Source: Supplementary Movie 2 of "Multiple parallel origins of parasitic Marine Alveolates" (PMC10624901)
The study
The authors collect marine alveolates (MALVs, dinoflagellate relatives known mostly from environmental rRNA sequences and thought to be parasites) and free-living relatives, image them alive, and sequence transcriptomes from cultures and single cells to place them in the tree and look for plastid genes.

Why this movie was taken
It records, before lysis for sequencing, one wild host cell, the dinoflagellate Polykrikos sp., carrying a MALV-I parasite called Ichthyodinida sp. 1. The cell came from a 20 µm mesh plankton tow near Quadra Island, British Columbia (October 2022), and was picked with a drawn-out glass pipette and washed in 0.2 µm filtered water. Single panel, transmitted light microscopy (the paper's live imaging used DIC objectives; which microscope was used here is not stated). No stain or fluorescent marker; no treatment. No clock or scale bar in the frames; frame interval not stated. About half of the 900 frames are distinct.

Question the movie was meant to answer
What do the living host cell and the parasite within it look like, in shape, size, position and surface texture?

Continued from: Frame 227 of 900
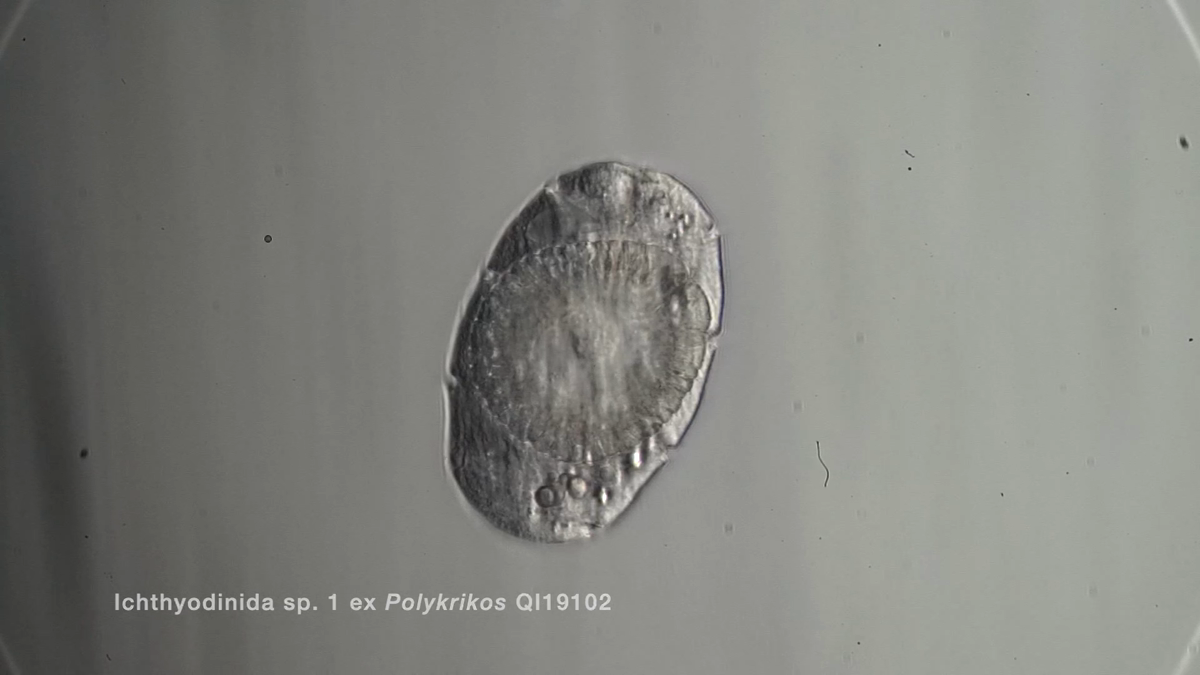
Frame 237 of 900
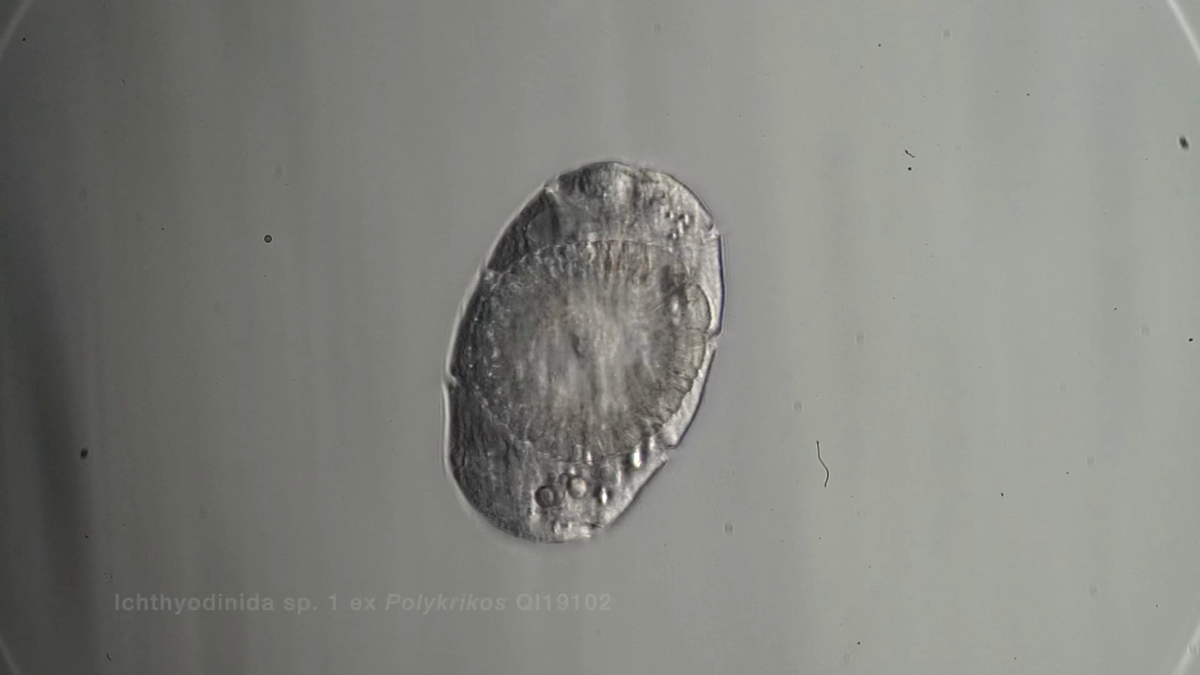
Polykrikos and its trophont stay still over this short interval: the host's rim, the marginal notches and the parasite's lobes and dark central slit keep their places, and only the caption fades. The images are live here, so the lack of visible drift or streaming is real, but the stretch is too short to say anything about growth, feeding or division.

The host flank does offer one detail not yet described. Beside the notch, the cap with the larger droplets carries fine, wavy, roughly lengthwise lines, and these persist unchanged. They could be surface striae or shallow wrinkles in the host's thin, unarmoured cortex, perhaps slackened as the parasite displaces or consumes cytoplasm, though that cause is a guess. Fibrous structures just beneath the surface would look similar. Either way, the host cap still has ordered texture, and its boundary shows no blebbing or rupture.

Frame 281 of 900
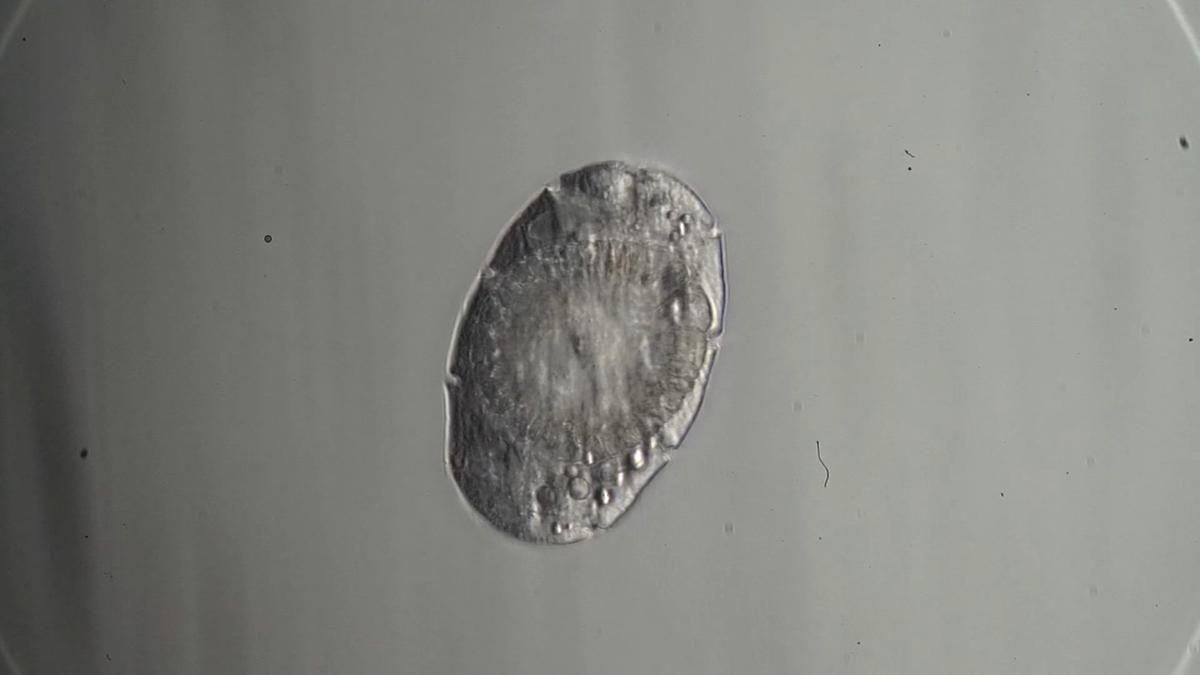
The Polykrikos keeps refractile inclusions packed into the cytoplasm the parasite has left it. Host outline and notches hold while the trophont's lobes soften and other details gradually sharpen, so the focal plane is drifting, probably toward the host surface, and neither cell is moving. At this level the inclusions form a curved row from the larger-droplet cap up the flank, just outside the trophont's edge. They are probably lipid or other stores, pushed aside as the parasite grew. Some look elongated, so extrusive organelles such as nematocysts are possible, but no capsule or coiled thread is resolved and the optical shading can stretch a round droplet. Their persistence suggests that the parasite has not used up all the host's inclusions.

On the other stretch of that flank, the "elongated body" separates into a smooth curved outline and a small refractile body inward of it, so treating it as one structure was probably too simple. The central slit stays put, with no sign of division.

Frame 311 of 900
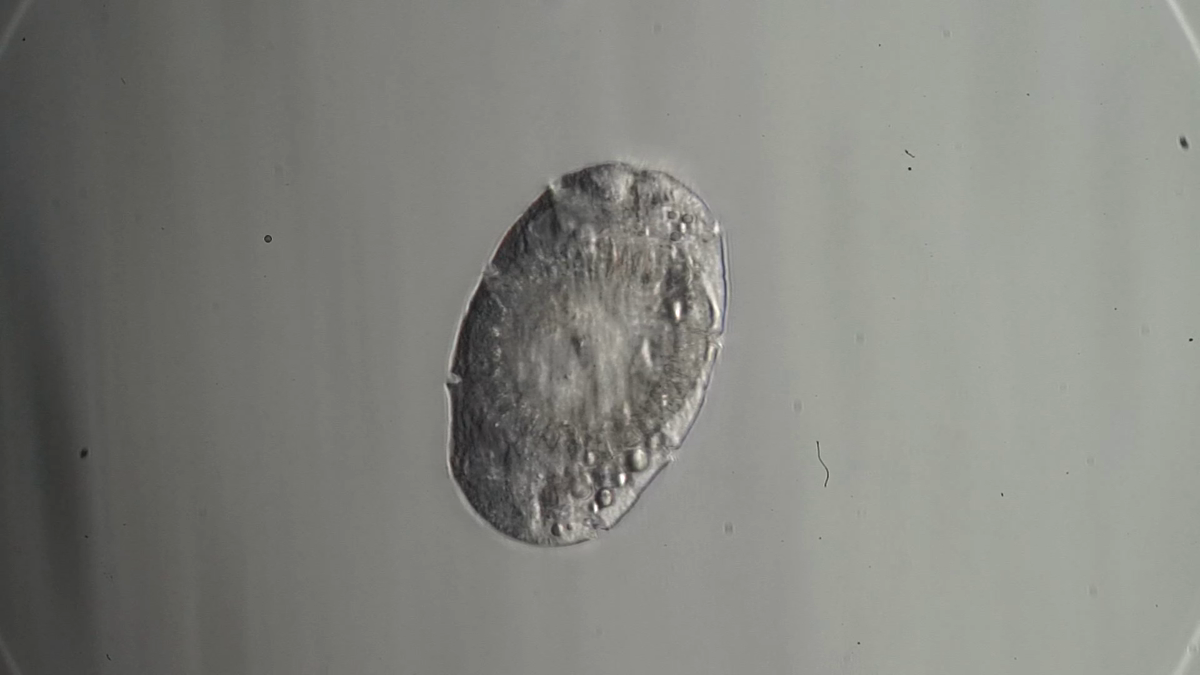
The trophont shows more of its interior as the focal plane keeps drifting. A pale, narrow, refractile sliver emerges between its centre and the flank lobes, and the striations run as long, nearly parallel streaks toward the middle, while the scalloped lobe tips and the transverse host groove blur. The Polykrikos's outline and notches hold, so neither cell is moving. The sliver could be an inclusion, a vacuole or a gap between folds; its gradual appearance fits a structure entering focus better than one forming.

The dark central slit persists in place through this drift, although the coarse grain beside it is gone. The slit may be the shaded edge of the same central body, still showing out of focus, or a separate cleft next to it; this level cannot decide between them.

In the host's larger-droplet cap, one round droplet fades as its neighbours stay bright. These inclusions evidently lie at several depths around the parasite, so that droplet's fading is no evidence of its consumption.

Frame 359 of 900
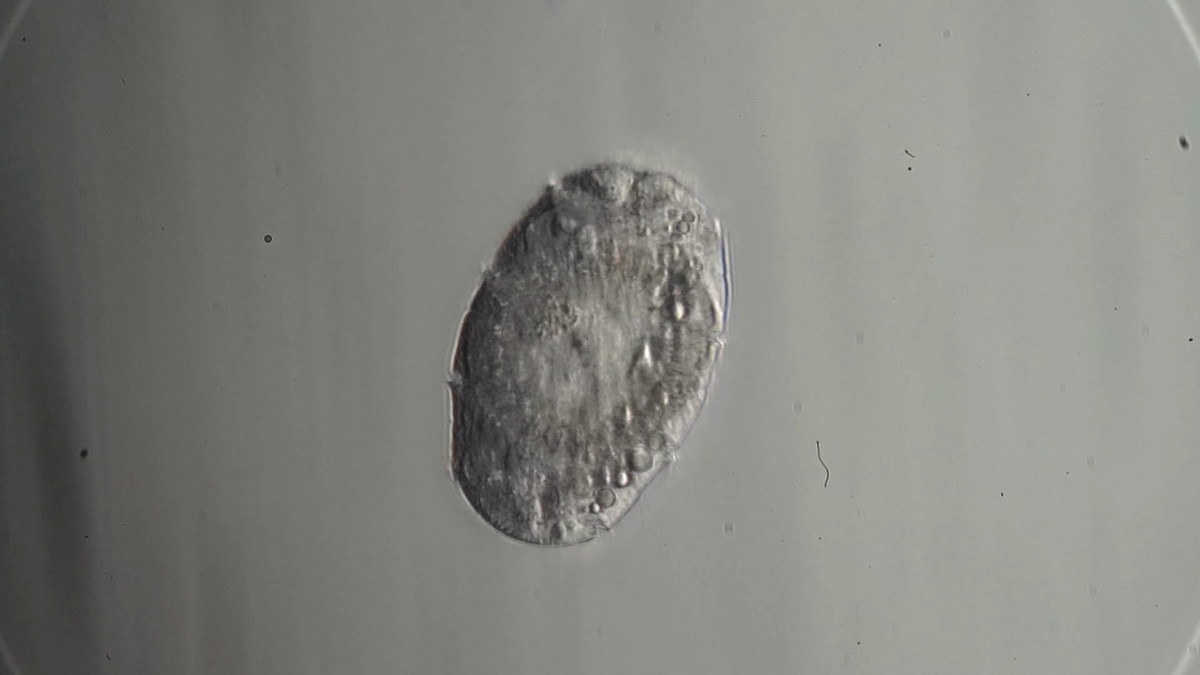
A compact cluster of coarse, dark granules comes into view over the trophont, off-centre from the slit and toward the small-granule cap. It sharpens progressively while the Polykrikos's rim blurs and the slit and lobes soften in place, so the focal plane is probably leaving the mid-level, rather than granules gathering. The cluster could be pigment or stored waste inside the parasite, or host inclusions in a thin cytoplasmic layer covering it; depth alone cannot separate these. It is offset from the grainy central body described earlier, so it is probably a different structure.

Along the flank facing the sliver, refractile inclusions now form a longer band linking the host's two caps. This suggests that host cytoplasm still wraps the trophont there, so my first picture of cytoplasm left mainly as end caps was too simple. The inclusions keep their places, with no visible streaming, and the parasite shows no division.

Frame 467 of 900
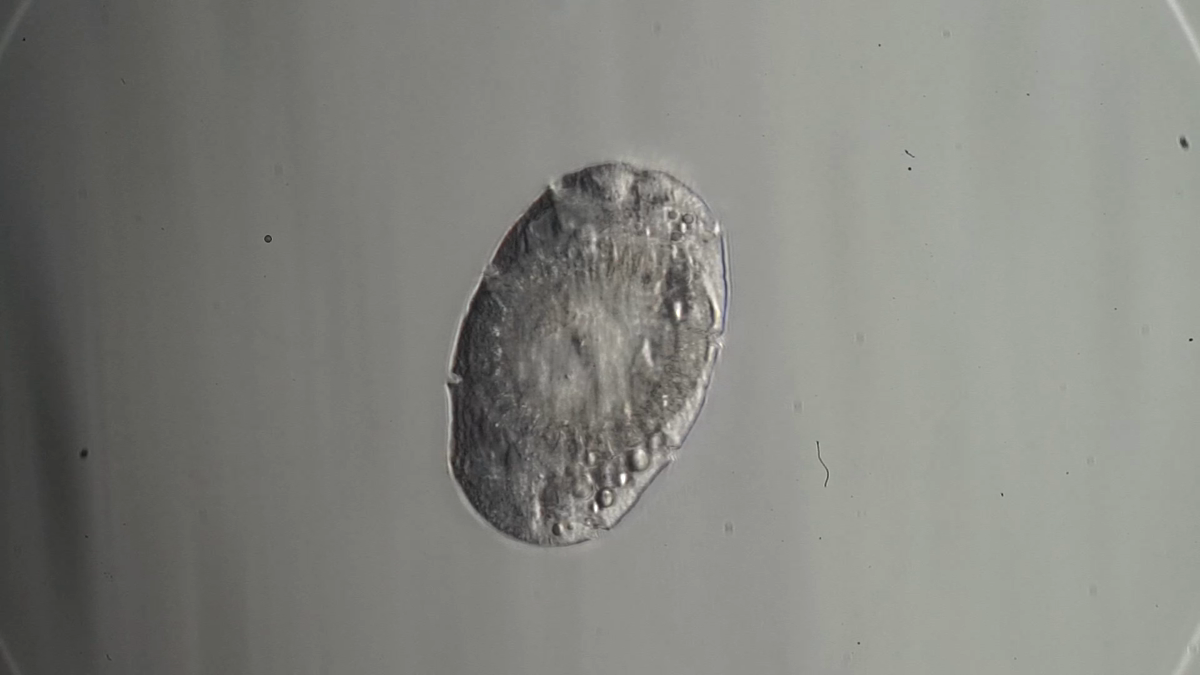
The trophont's granule cluster and the Polykrikos's inclusion band each belong to a limited depth near one face of the infected cell. Both sharpen first, with the cluster resolving into a compact mass of small rounded granules and more droplets appearing along the flank. The cluster then fades almost completely and the band thins, while the host rim, notches and the trophont's striations regain definition. Because these changes reverse together without displacement, they reflect focus moving away from the mid-level and back, not granules gathering and dispersing or droplets being consumed.

The extra droplets lie inward of the flank, over the trophont in projection, so a thin sheet of host cytoplasm probably drapes over that face. The granules could share that sheet or lie in the parasite's own periphery; a deep, central position now seems unlikely. The dark slit spans these levels, and the parasite still shows no partitioning. Neither cell moves, and the host surface remains intact.

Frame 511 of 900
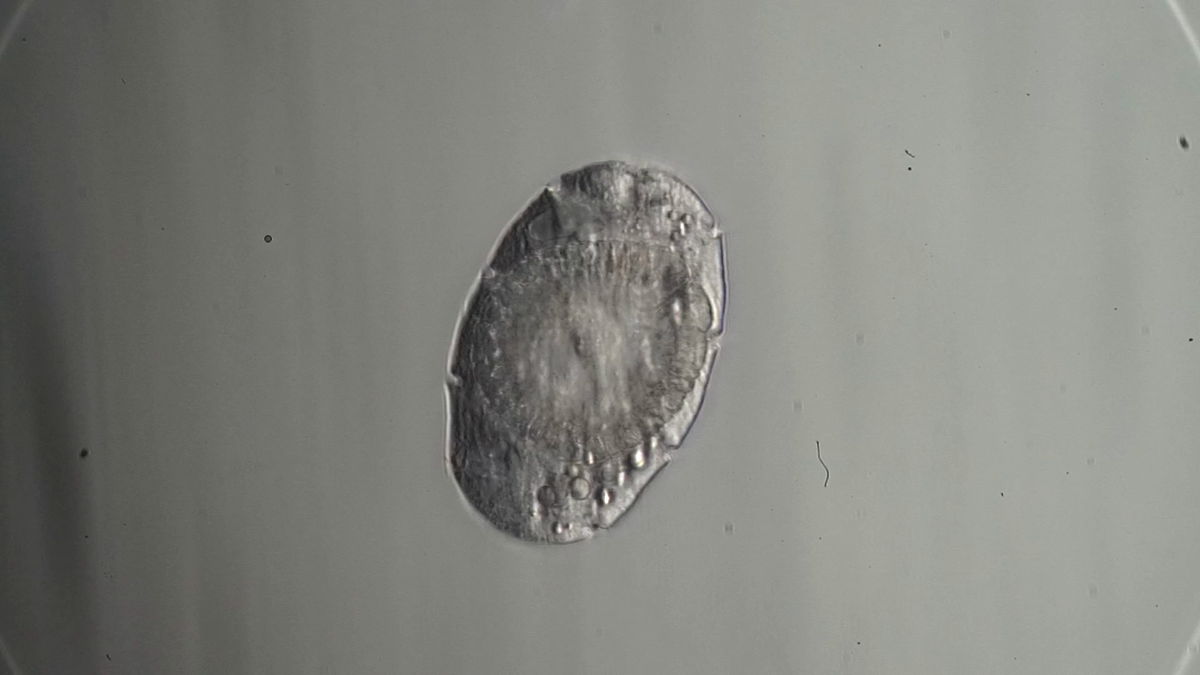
The Polykrikos keeps a thin strip of its own cytoplasm along the droplet-bearing flank even near mid-depth, so the trophont is wrapped at its side as well as draped over one face. As focus gradually returns toward the mid-level, with neither cell moving, the parasite's scalloped edge separates clearly from the host rim there. A pale, textured layer lies between them and continues into the larger-droplet cap. This remnant could still carry host material between the caps, although no streaming is visible.

At the small-granule cap, the trophont's club-shaped lobes sharpen beneath a fine transverse boundary. In the opposite cap, a round droplet regains its crisp outline, again showing that inclusions lie at several depths rather than forming or dissolving.

The smooth curved outline on the flank now appears to meet a notch in the host rim. It may therefore be an infolded host groove, making my earlier placement within the parasite's compartment less secure. The trophont remains undivided.

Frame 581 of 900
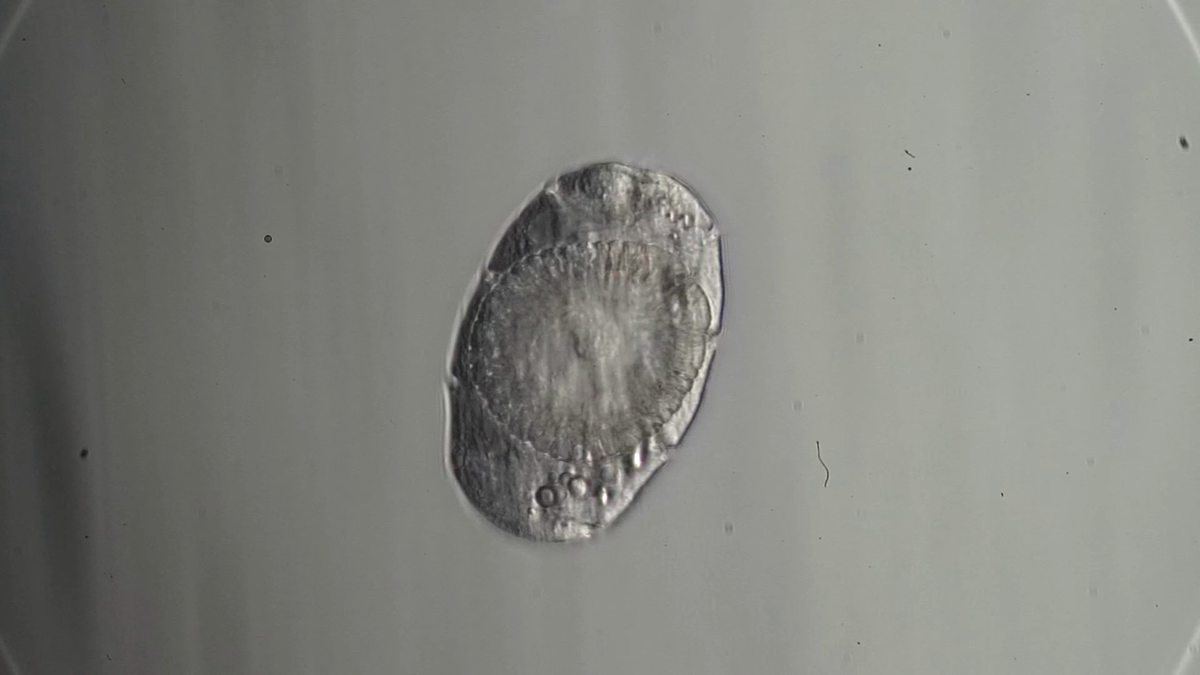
The trophont is a single, nearly oval cell whose folded margin probably runs all the way around it at mid-depth. As focus keeps returning gradually to that level, the scalloped ring closes: club-shaped lobes sharpen beneath the small-granule cap, along the droplet-bearing flank and against the larger-droplet cap. Neither cell shifts, so the ring is being brought into view and is not forming.

On the opposite flank, the small bright points I described now line up with this ring, which favours lobe tips over separate granules. A fine, smooth line follows the tips closely, so any space between the lobes and the covering must be narrow at this depth. The smooth outline on the flank also appears to continue this margin, swinging the balance back from a host groove toward the parasite's boundary.

The Polykrikos's cytoplasm remains as a textured layer outside the ring, and its droplets again sharpen at different depths. The dark slit persists, with no partitioning of the parasite.

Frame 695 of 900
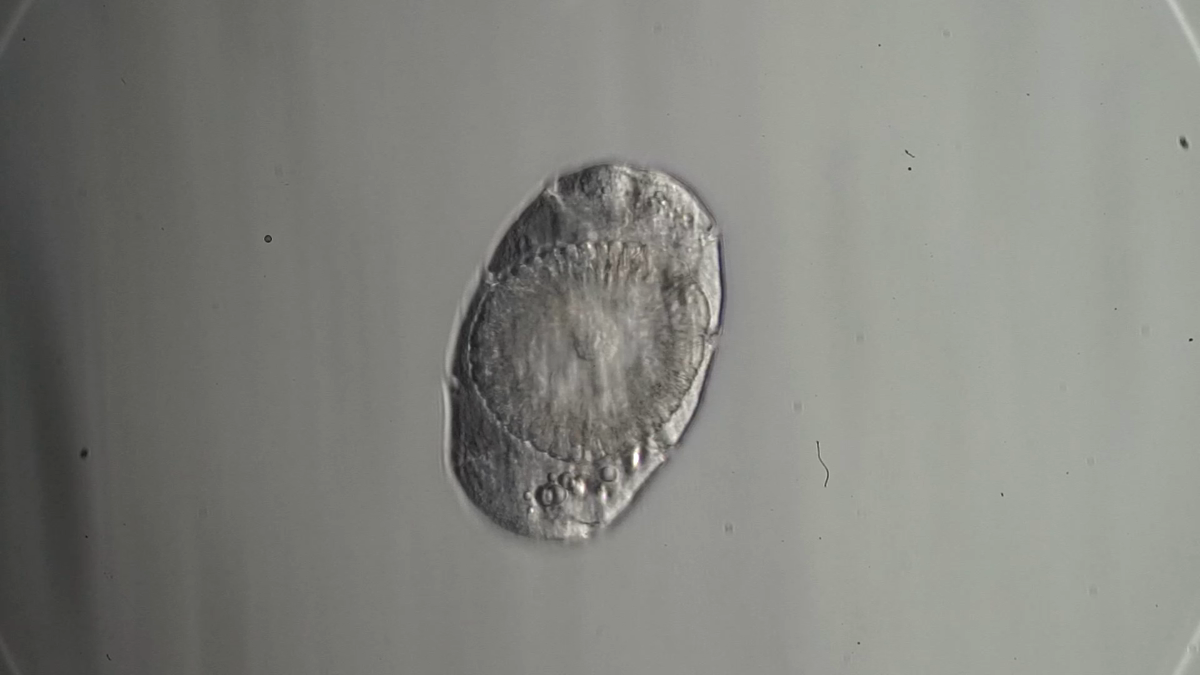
The trophont probably has one small, rounded body at its centre, and the dark slit is likely its edge. As focus continues to move slowly, with host outline and lobes fixed, the slit stays in place while a faint, grainy, rounded face strengthens beside it, and the slit's lower end curves toward that face as if both belonged to one outline. The slit and the brighter far edge lie on the same sides as the dark and bright flanks of the whole host, the shading expected of a single rounded body in this contrast. A nucleus remains the best guess, although no chromosomes are resolved and a central vacuole or inclusion is possible. Its single outline gives no hint of nuclear division.

The trophont's lobes sharpen against both caps, especially as narrow, club-tipped columns beneath the small-granule cap. Their striations point toward the central body from several sides, so the whole cell appears radially organized.

In the Polykrikos, another round droplet becomes crisp beside the earlier ones in the larger-droplet cap. Nearby inclusions hold their places, so this is a stored body entering focus and not new accumulation. The host surface stays intact, and neither cell visibly moves.

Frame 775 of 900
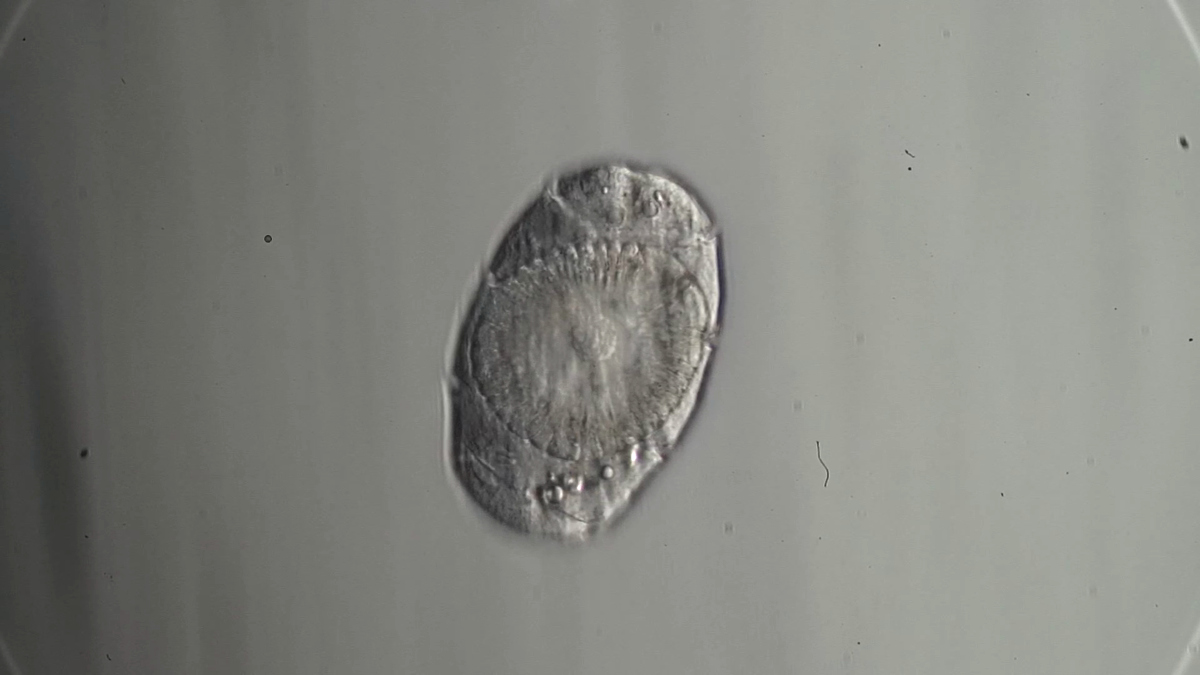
The trophont's central body now looks like one compact, coarsely grainy sphere with a knobbly edge, and the striations still converge on it. It becomes gradually clearer as focus drifts on, and faster near the end, changing detail throughout both cells without shifting their outlines, so the body is being resolved, not formed. The texture would suit a nucleus with condensed chromatin, though a packed inclusion is still possible, and there is no sign of partitioning.

On the trophont's flank, a smooth, elongated outline again looks like a nearly closed loop between the striated region and the host rim. This makes a discrete vacuole or organelle plausible again, so I leaned too far toward reading it as simply the parasite's margin; which cell owns it remains unclear.

In the Polykrikos, two round bodies reappear in the small-granule cap, while the opposite cap's droplets turn from dark-rimmed to bright-centred in place. That lens-like behaviour fits lipid stores, with no evidence of their being consumed here.

